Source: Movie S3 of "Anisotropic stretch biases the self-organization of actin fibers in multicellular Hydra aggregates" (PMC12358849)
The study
The authors dissociate Hydra vulgaris body columns into single cells, let them reaggregate, and follow the actin fibres of the regenerating tissue by imaging, image analysis and physical perturbations. Dissociation removes the original basal actin fibres.

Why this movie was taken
It is part of the unperturbed description by live imaging. One free-floating aggregate in water, mounted in an FEP cuvette, was filmed by light-sheet microscopy (10x objective; maximum-intensity projection). Greyscale: LifeAct-GFP, labelling actin in the ectoderm (outer layer). Colour overlay: the calculated local nematic order parameter, a measure of how similar neighbouring fibre angles are (0 = fully disordered, 1 = fully aligned). The colour bar runs from -1 (purple) through blue-green to 1 (yellow). It is the same aggregate as Movie S2. Single panel; axes in pixels, no scale bar. Printed clock in hours postaggregation (hpa), 28:00 to 51:00; about 10 min per frame if frames are evenly spaced (the Movie S2 caption says 28 to 48 hpa).

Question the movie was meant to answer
How is local actin fibre alignment distributed over the aggregate surface, and does this change with time?

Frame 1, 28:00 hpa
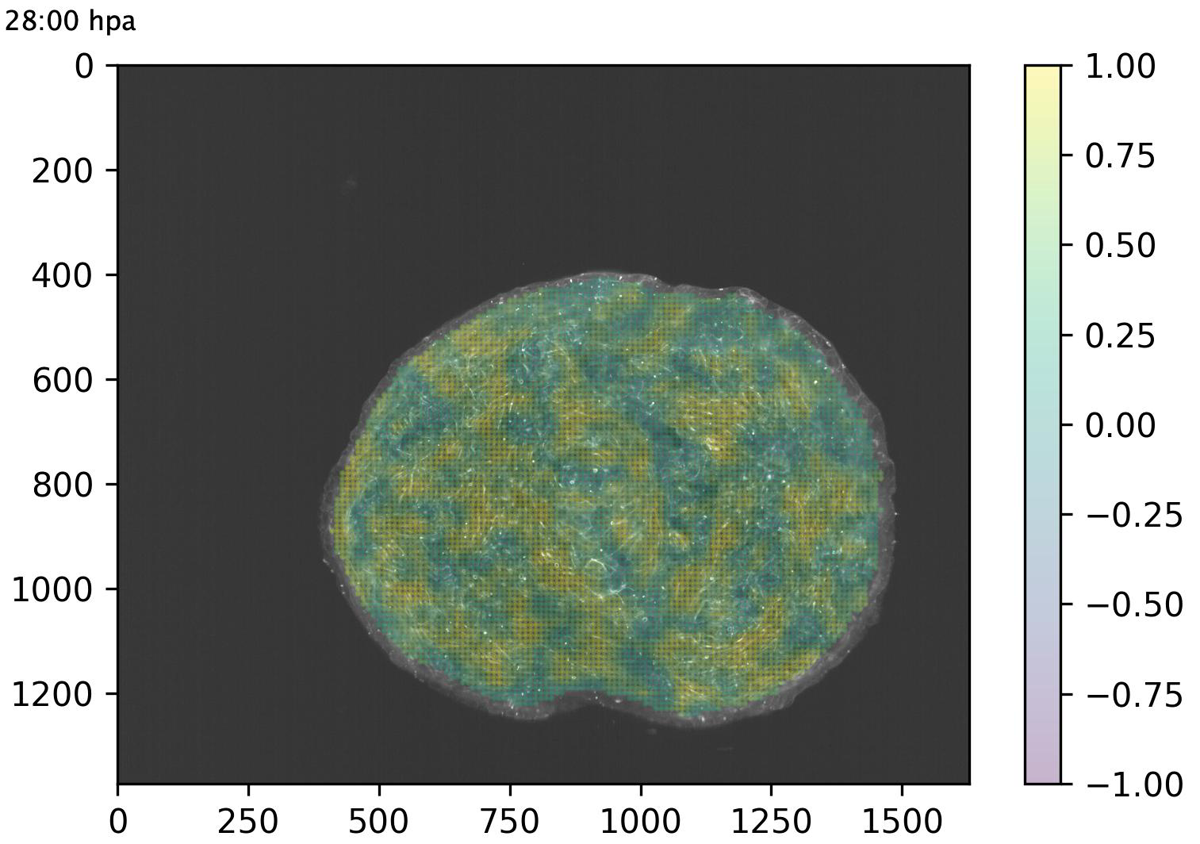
This aggregate is rebuilding a Hydra body from mixed, dissociated cells. From other work, ectodermal and endodermal epithelial cells sort within about the first day into an outer and an inner layer, which then enclose a fluid-filled cavity. Each epithelial cell is also a muscle cell: ectodermal cells carry contractile basal actin bundles that, in an intact polyp, join across neighbours into long fibres parallel to the oral-aboral axis. Dissociation erased these fibres, so the ectoderm must assemble new ones and agree on their direction without an inherited tissue axis. LifeAct-GFP shows ectodermal actin, and the order parameter asks how far neighbouring fibres have reached that agreement.

At 28 hpa the ectoderm has already made fibres but has no shared direction. LifeAct marks short, often curved bundles pointing many ways, and patches of well-aligned fibres interlock with poorly aligned ones across the visible surface. High local order means only that neighbours agree, so separate patches may still point differently. This mosaic suggests that alignment begins locally, probably through contacts or tension between adjacent cells. The aggregate is a compact, slightly elongated mass with an indentation on one side, perhaps a fold or incomplete rounding, and no head or tentacles are visible.

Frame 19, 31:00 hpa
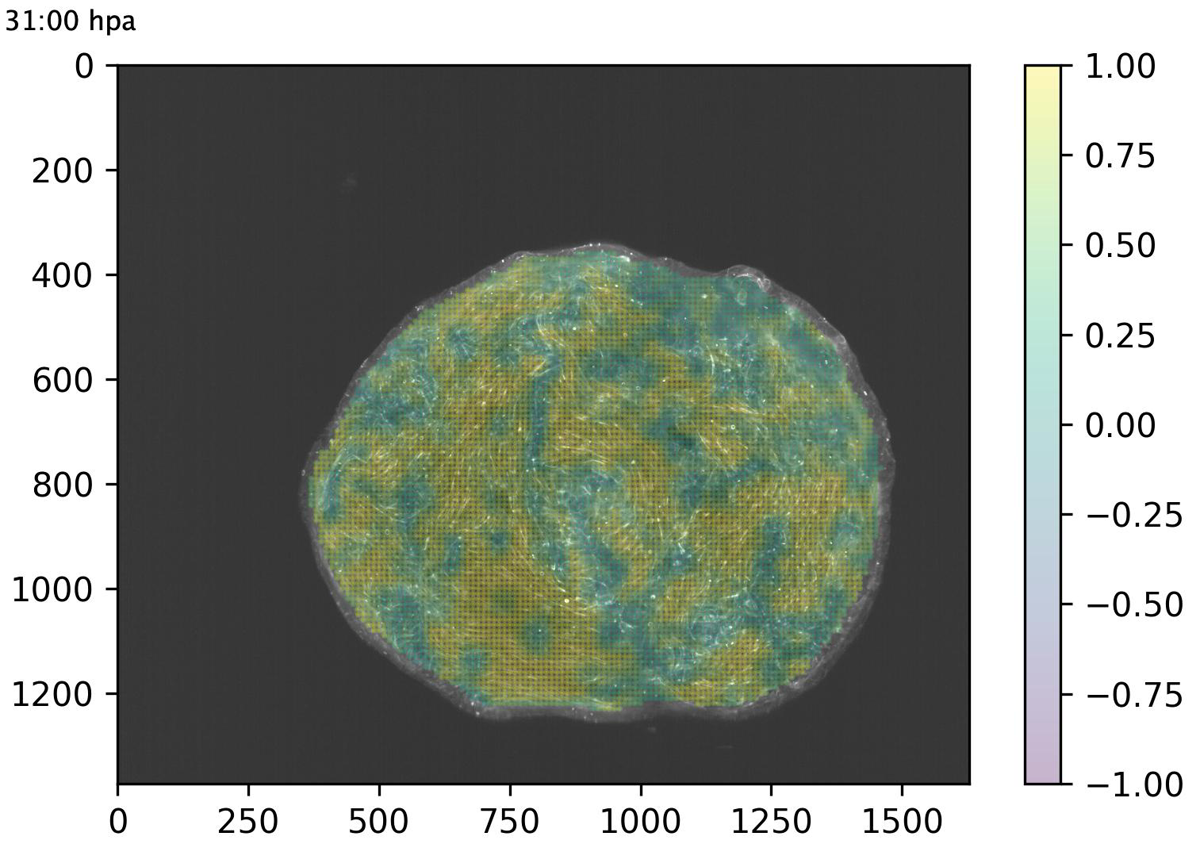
The ectodermal cells are extending their agreement on fibre direction from small patches to domains many cells wide. By 31 hpa the scattered high-order patches have enlarged and joined, most clearly over the half of the aggregate toward its narrower end, where LifeAct now shows long, nearly parallel fibres. The change is gradual, as expected if cells adjust their basal bundles to their neighbours' direction, probably through junctions and shared tension; clearer fibres as bundles thicken could also raise the measured order.

Low order is retreating into narrow seams and small spots. One seam separates neighbouring aligned domains, probably where their directions conflict, and fibres curve around a disordered area near the centre of the visible face. Some of these spots may be topological defects, which order alone cannot simply erase.

The indentation flattened by about 30 hpa, favouring incomplete rounding, and the outline has enlarged slightly, perhaps as the cavity takes up fluid and stretches the ectoderm.

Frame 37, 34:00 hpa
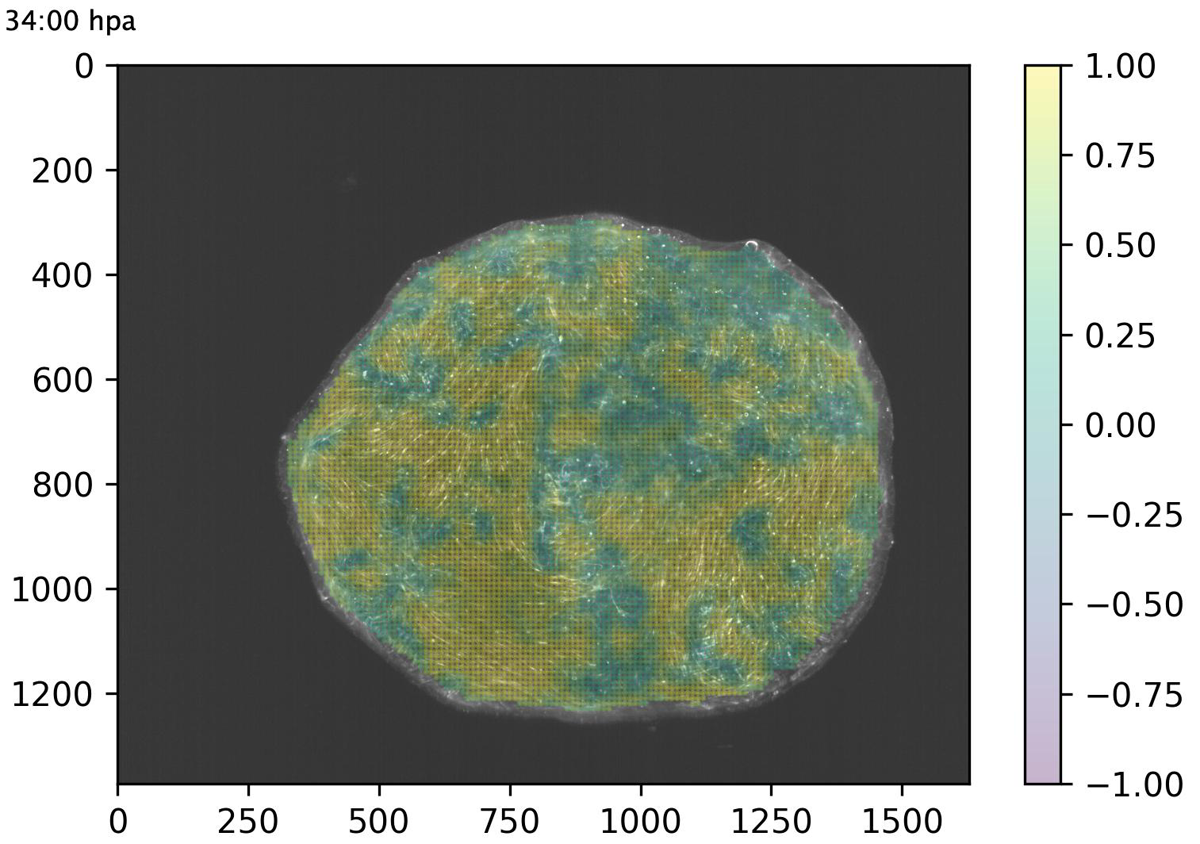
The ectoderm is consolidating its fibre domains, but some boundaries persist. Toward the narrower end, cells now share long, gently fanning LifeAct fibres over a larger area. The broader end is catching up, with nearly parallel bundles on its flank. Just beyond the central seam, curved bundles have been joined by an aligned patch that now lies close to the seam.

The seam itself stays in much the same place for three hours, which suggests that it separates domains whose directions conflict rather than tissue that simply lacks fibres. Cells there probably receive competing cues from their two sides.

Order also falls in brief episodes. At 31:30, 32:10 and 33:40 it drops across the broader half and largely returns by the next frame, ten minutes later. The broad low-order area beside the seam at 34:00 looks like another such episode: parallel fibres crossed it at 33:50, and they now look blurred. Cells cannot plausibly rebuild bundles that fast, so contraction or movement during the scan is likelier.

The aggregate's projected area grows by about 9%, at much the same pace as before, consistent with fluid uptake into the cavity. The resulting stretch might help align fibres, but the movie cannot separate the two.

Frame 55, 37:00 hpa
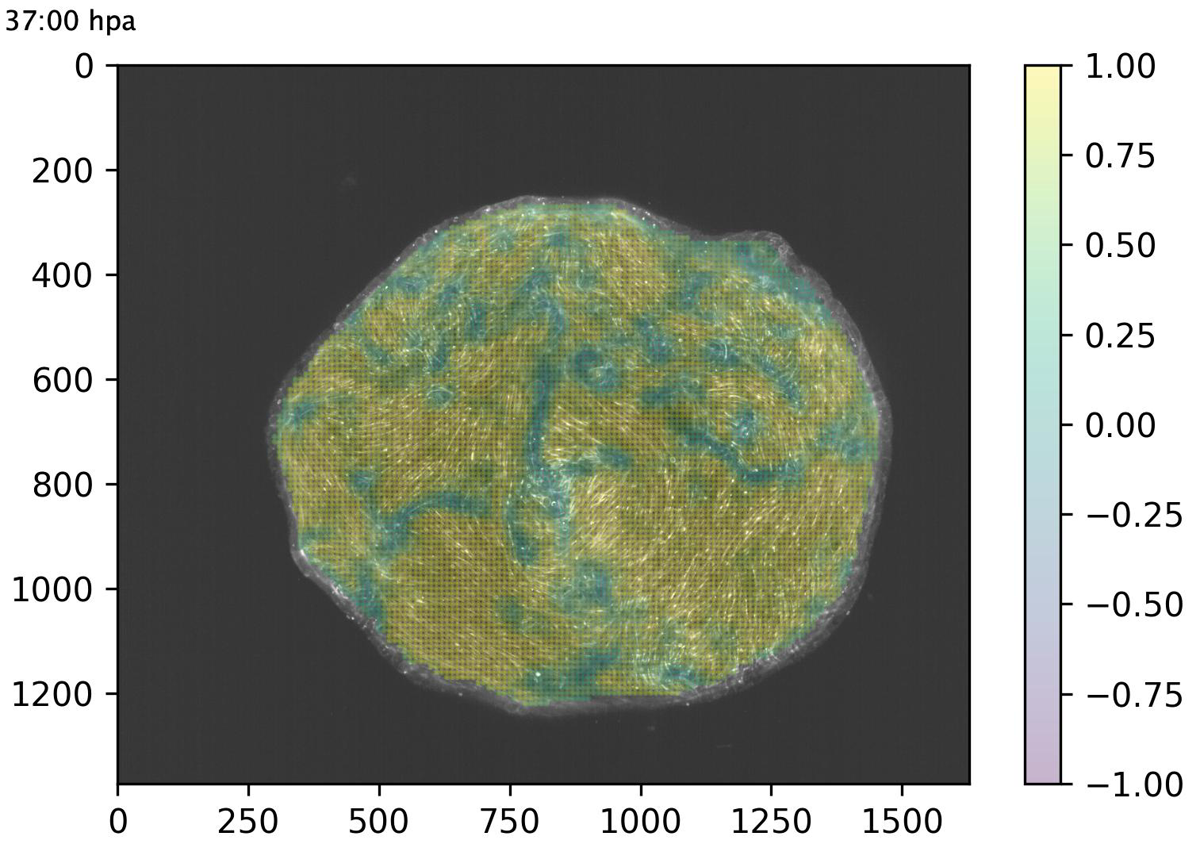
The ectoderm has now turned most of its surface into aligned domains, and the remaining disorder is confined largely to narrow boundaries and small islands, roughly a fifth of the visible face. The broad area beside the central seam regains most of its order by 34:10, too soon for new bundles to form, so its loss at 34:00 was probably contraction or movement. By 35:30 LifeAct shows parallel fibres there running across the steep fibres on the seam's other side. The seam then sharpens instead of closing, which strengthens the case for conflicting directions: once cells on both sides have joined coherent domains, only those between them lack a consistent cue. The analysis window partly sets the seam's apparent width.

Toward the narrower end, separate low-order spots link into a second seam, where fibres seem to meet at an angle. Similar lines cross the broader half. At the lower end of the central seam, cells keep a bright tangle of actin, so fibres are present but unaligned, possibly around a defect.

The aggregate enlarges by only about 5%, so rapid swelling is unlikely to explain this ordering.

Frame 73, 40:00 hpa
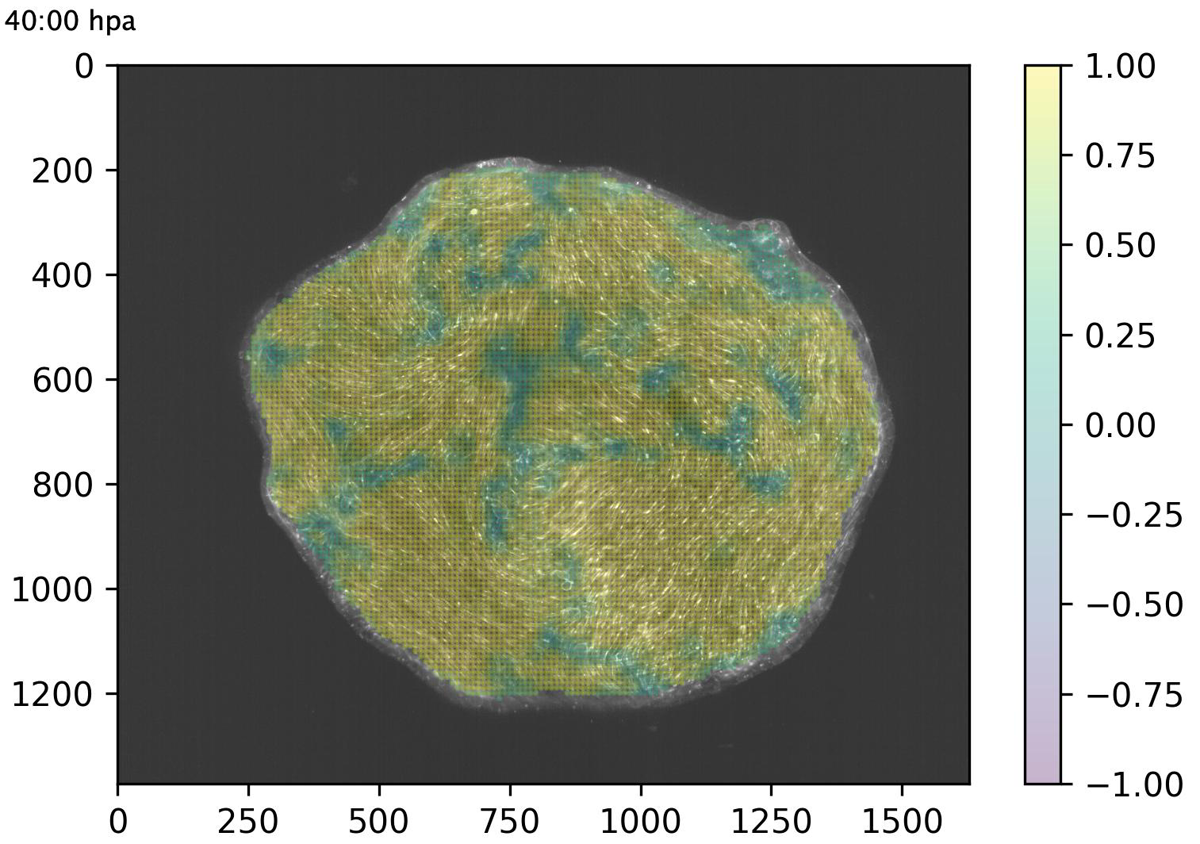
The ectoderm is now ordering the region beyond the upper end of the central seam, where disorder had lasted longest. Many scattered low-order spots clear there by about 39:00, and LifeAct shows long parallel fibres reaching over this pole. Cells probably join neighbouring domains as they align, so small disordered islands vanish more readily than boundaries between coherent domains.

Those boundaries persist. The central and second seams keep their places, and their lengths fluctuate from frame to frame without a clear trend. Beside the central seam, the tangled actin is giving way to more parallel fibres, although a low-order spot lingers near its lower end, so a defect there remains possible. Fibres approaching the seam bend alongside it, so some directional conflict is probably being eased by gradual curvature. A low-order area remains around the small bulge on the broader end's flank.

Order also drops briefly beside the seam and across the broader half at 37:20, 38:20 to 38:30, 39:20 and 39:40, then returns within about ten minutes. Such speed fits contraction or movement, not bundle rebuilding.

The aggregate enlarges by about 6%, probably by fluid uptake, so stretch could contribute to alignment.

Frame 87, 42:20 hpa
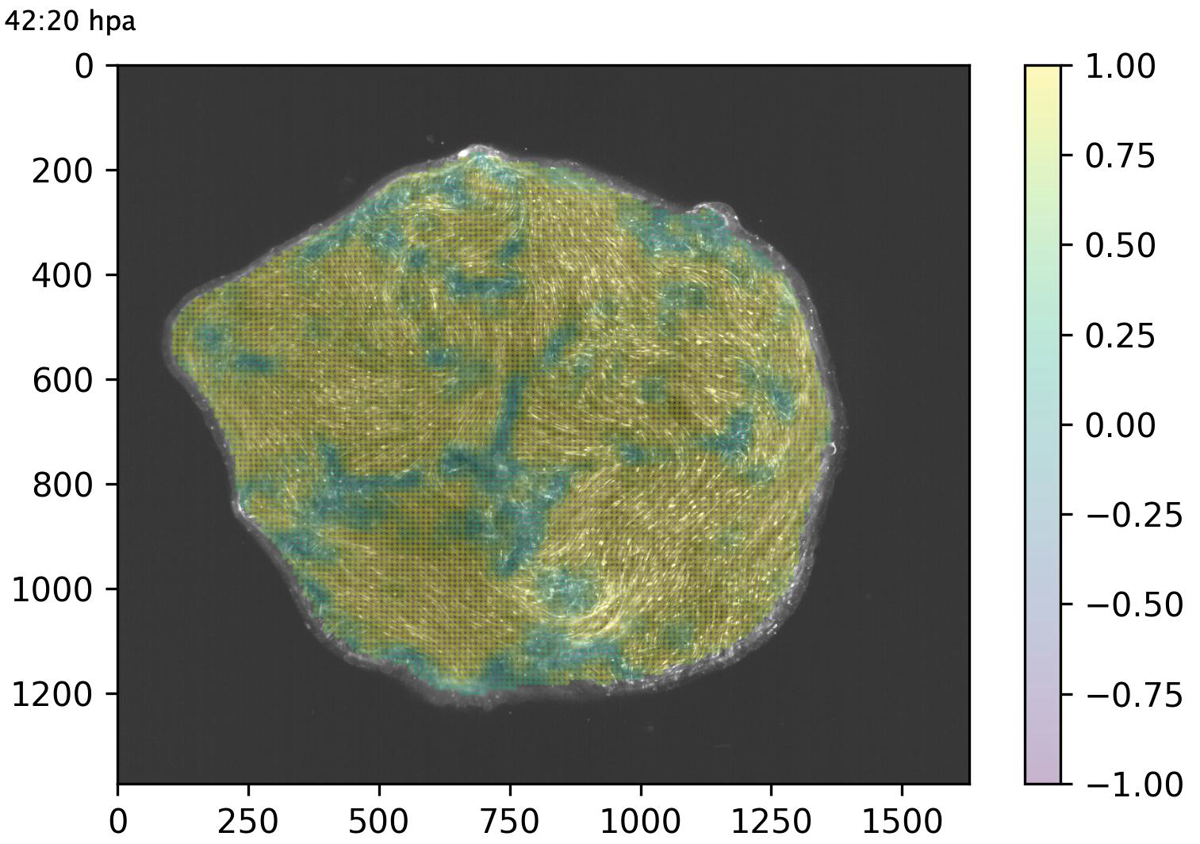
The ectoderm has reached a stage where most cells agree on direction and the remaining conflicts are compact and stubborn. The low-order branch running from the central seam into the broader half fades and reforms, and is still traceable at 42:10. LifeAct fibres curl around a pair of small spots on that half's flank. A sharply curved band now wraps a low-order spot beside the seam's lower end, which makes a lasting defect there more likely. The second seam has lengthened and, by 41:00, nearly meets the central one.

Broad low-order areas appear near the upper pole at 40:20 and in the broader half at 41:30, each gone ten minutes later. That is too quick for rebuilding fibres. LifeAct is dim in these areas, as it is in the low-order area below the second seam at 42:20, where fibres remain visible. In Hydra fragments, transient contractions of ectodermal fibres stretch tissue locally, most strongly where the fibre pattern converges (PMC11925399). Brief stretching or movement of the same kind could explain the dimming here.

Meanwhile the narrower end draws out in pulses into a blunt point. Muscle tension or early outgrowth could do this; no head structures are visible.

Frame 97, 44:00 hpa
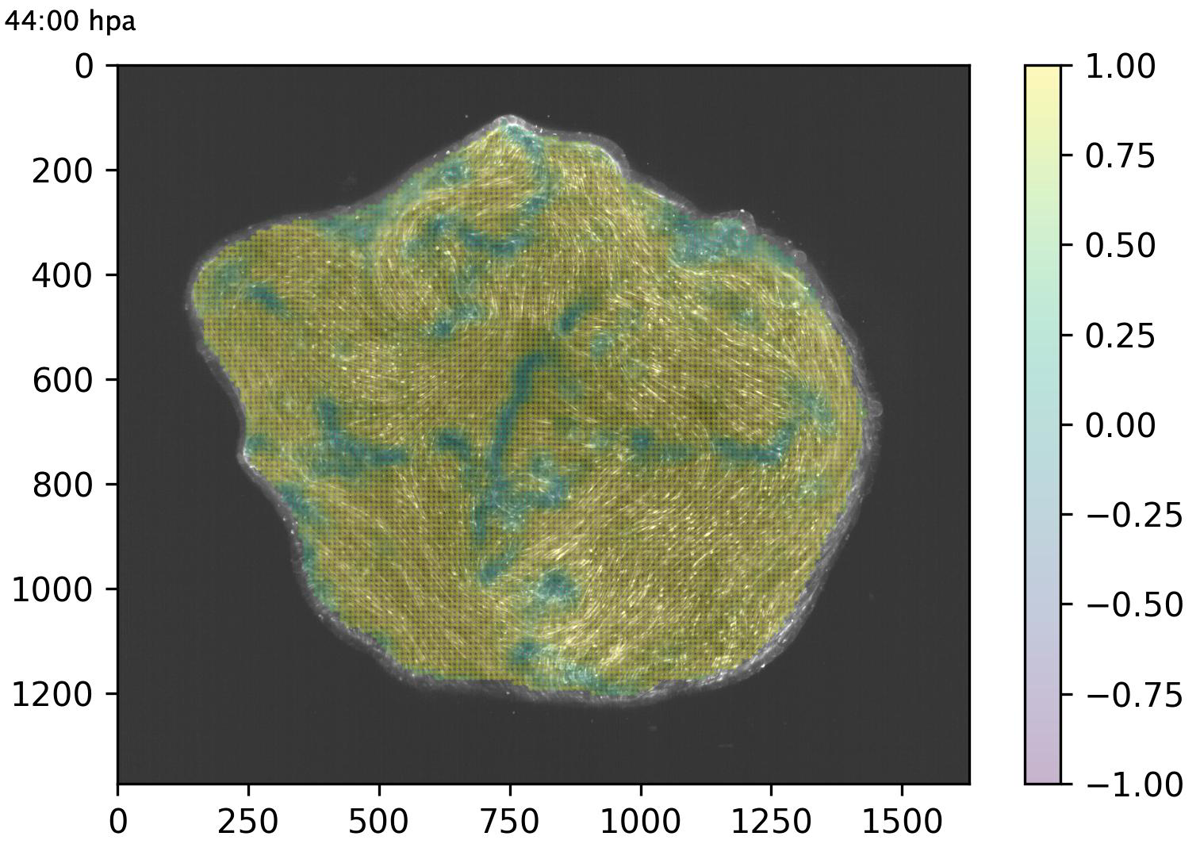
The ectoderm now holds its fibre pattern while its muscle cells probably bend the whole tissue. The dim, low-order area below the second seam recovers within about ten minutes, and another drop spreads through the broader half at 43:10 and has mostly faded by 43:20. LifeAct fibres look dim and blurred during it, then sharp and parallel again, so the underlying bundles probably persisted.

The conflicts that outlast these episodes mark longer-lived mismatches. The central seam sharpens, the curved band still wraps the spot near its lower end, and the fragments in the broader half line up where differently angled fibres meet. Around a patch near the upper pole, cells now share clearer curving fibres, perhaps an organised vortex.

The narrower end's point rounds into a lobe, while the upper pole peaks, mainly after 43:40. Such quick reversal favours contraction over the early outgrowth I raised before, though rotation could contribute to the changed profile.

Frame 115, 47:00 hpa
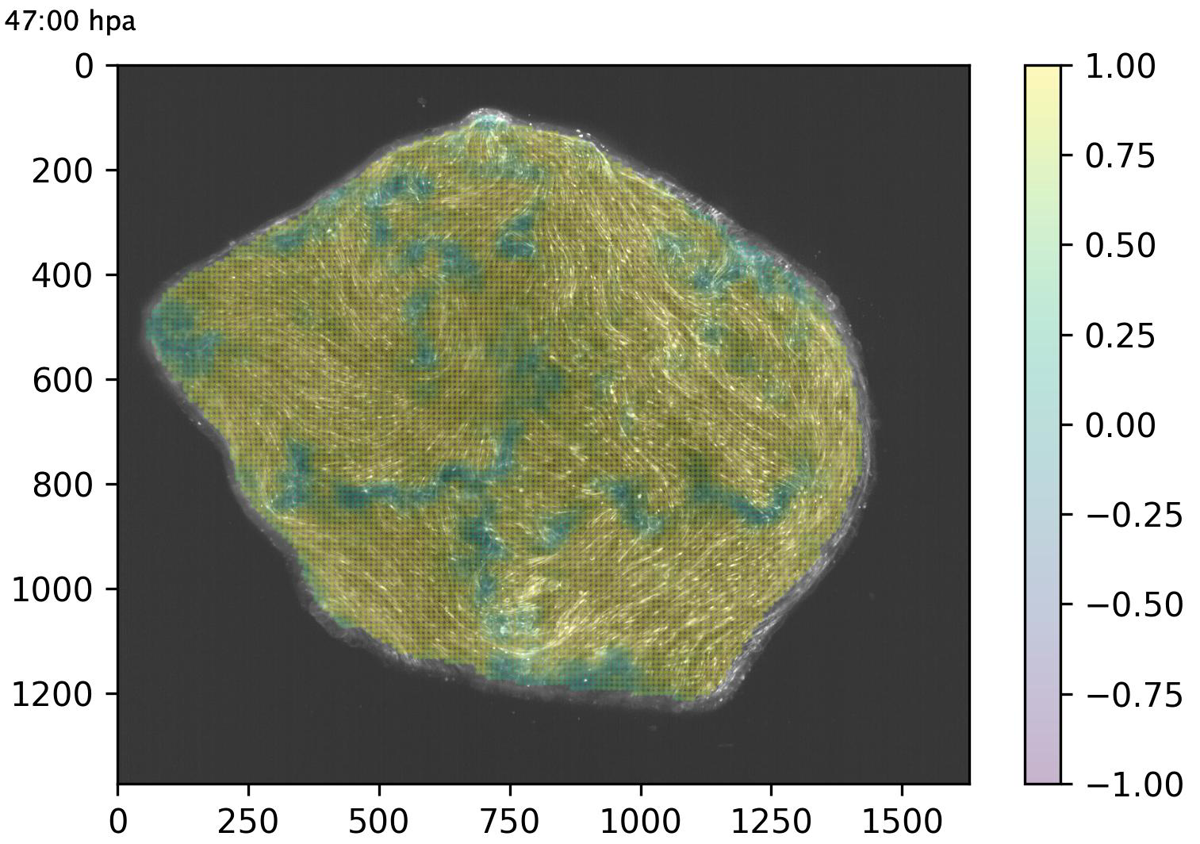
The ectoderm is resolving its most stubborn conflict piece by piece. Apart from brief blurring after 45:30, the central seam stays sharp and straight until about 46:10, then breaks up from its upper end. By 47:00 only a diffuse low-order patch marks that stretch, and LifeAct fibres from the narrower half sweep round toward the steep fibres beyond it. Cells there have probably turned gradually enough for the mismatch to become a bend, although fibres are dim there, so stretch may also lower the score. The conflict has not vanished: the second seam is now a nearly continuous line meeting the central seam's remnant, and a curved band still surrounds disorder near its lower end.

Order drops across the narrower half at 45:30, where LifeAct brightens and fibres blur, and largely recovers ten minutes later. Another drop crosses part of the broader half at 46:40. Both suggest contraction rather than fibre loss.

The narrower end draws out again in pulses, mainly after 45:40, with persistent disorder at its tip. This reopens the question of outgrowth, although the upper pole stays peaked and a new lower corner forms. A small fibre-free gap in the broader half also shifts about 0.1 mm relative to the outline, so slow rolling may contribute to the changed profile.

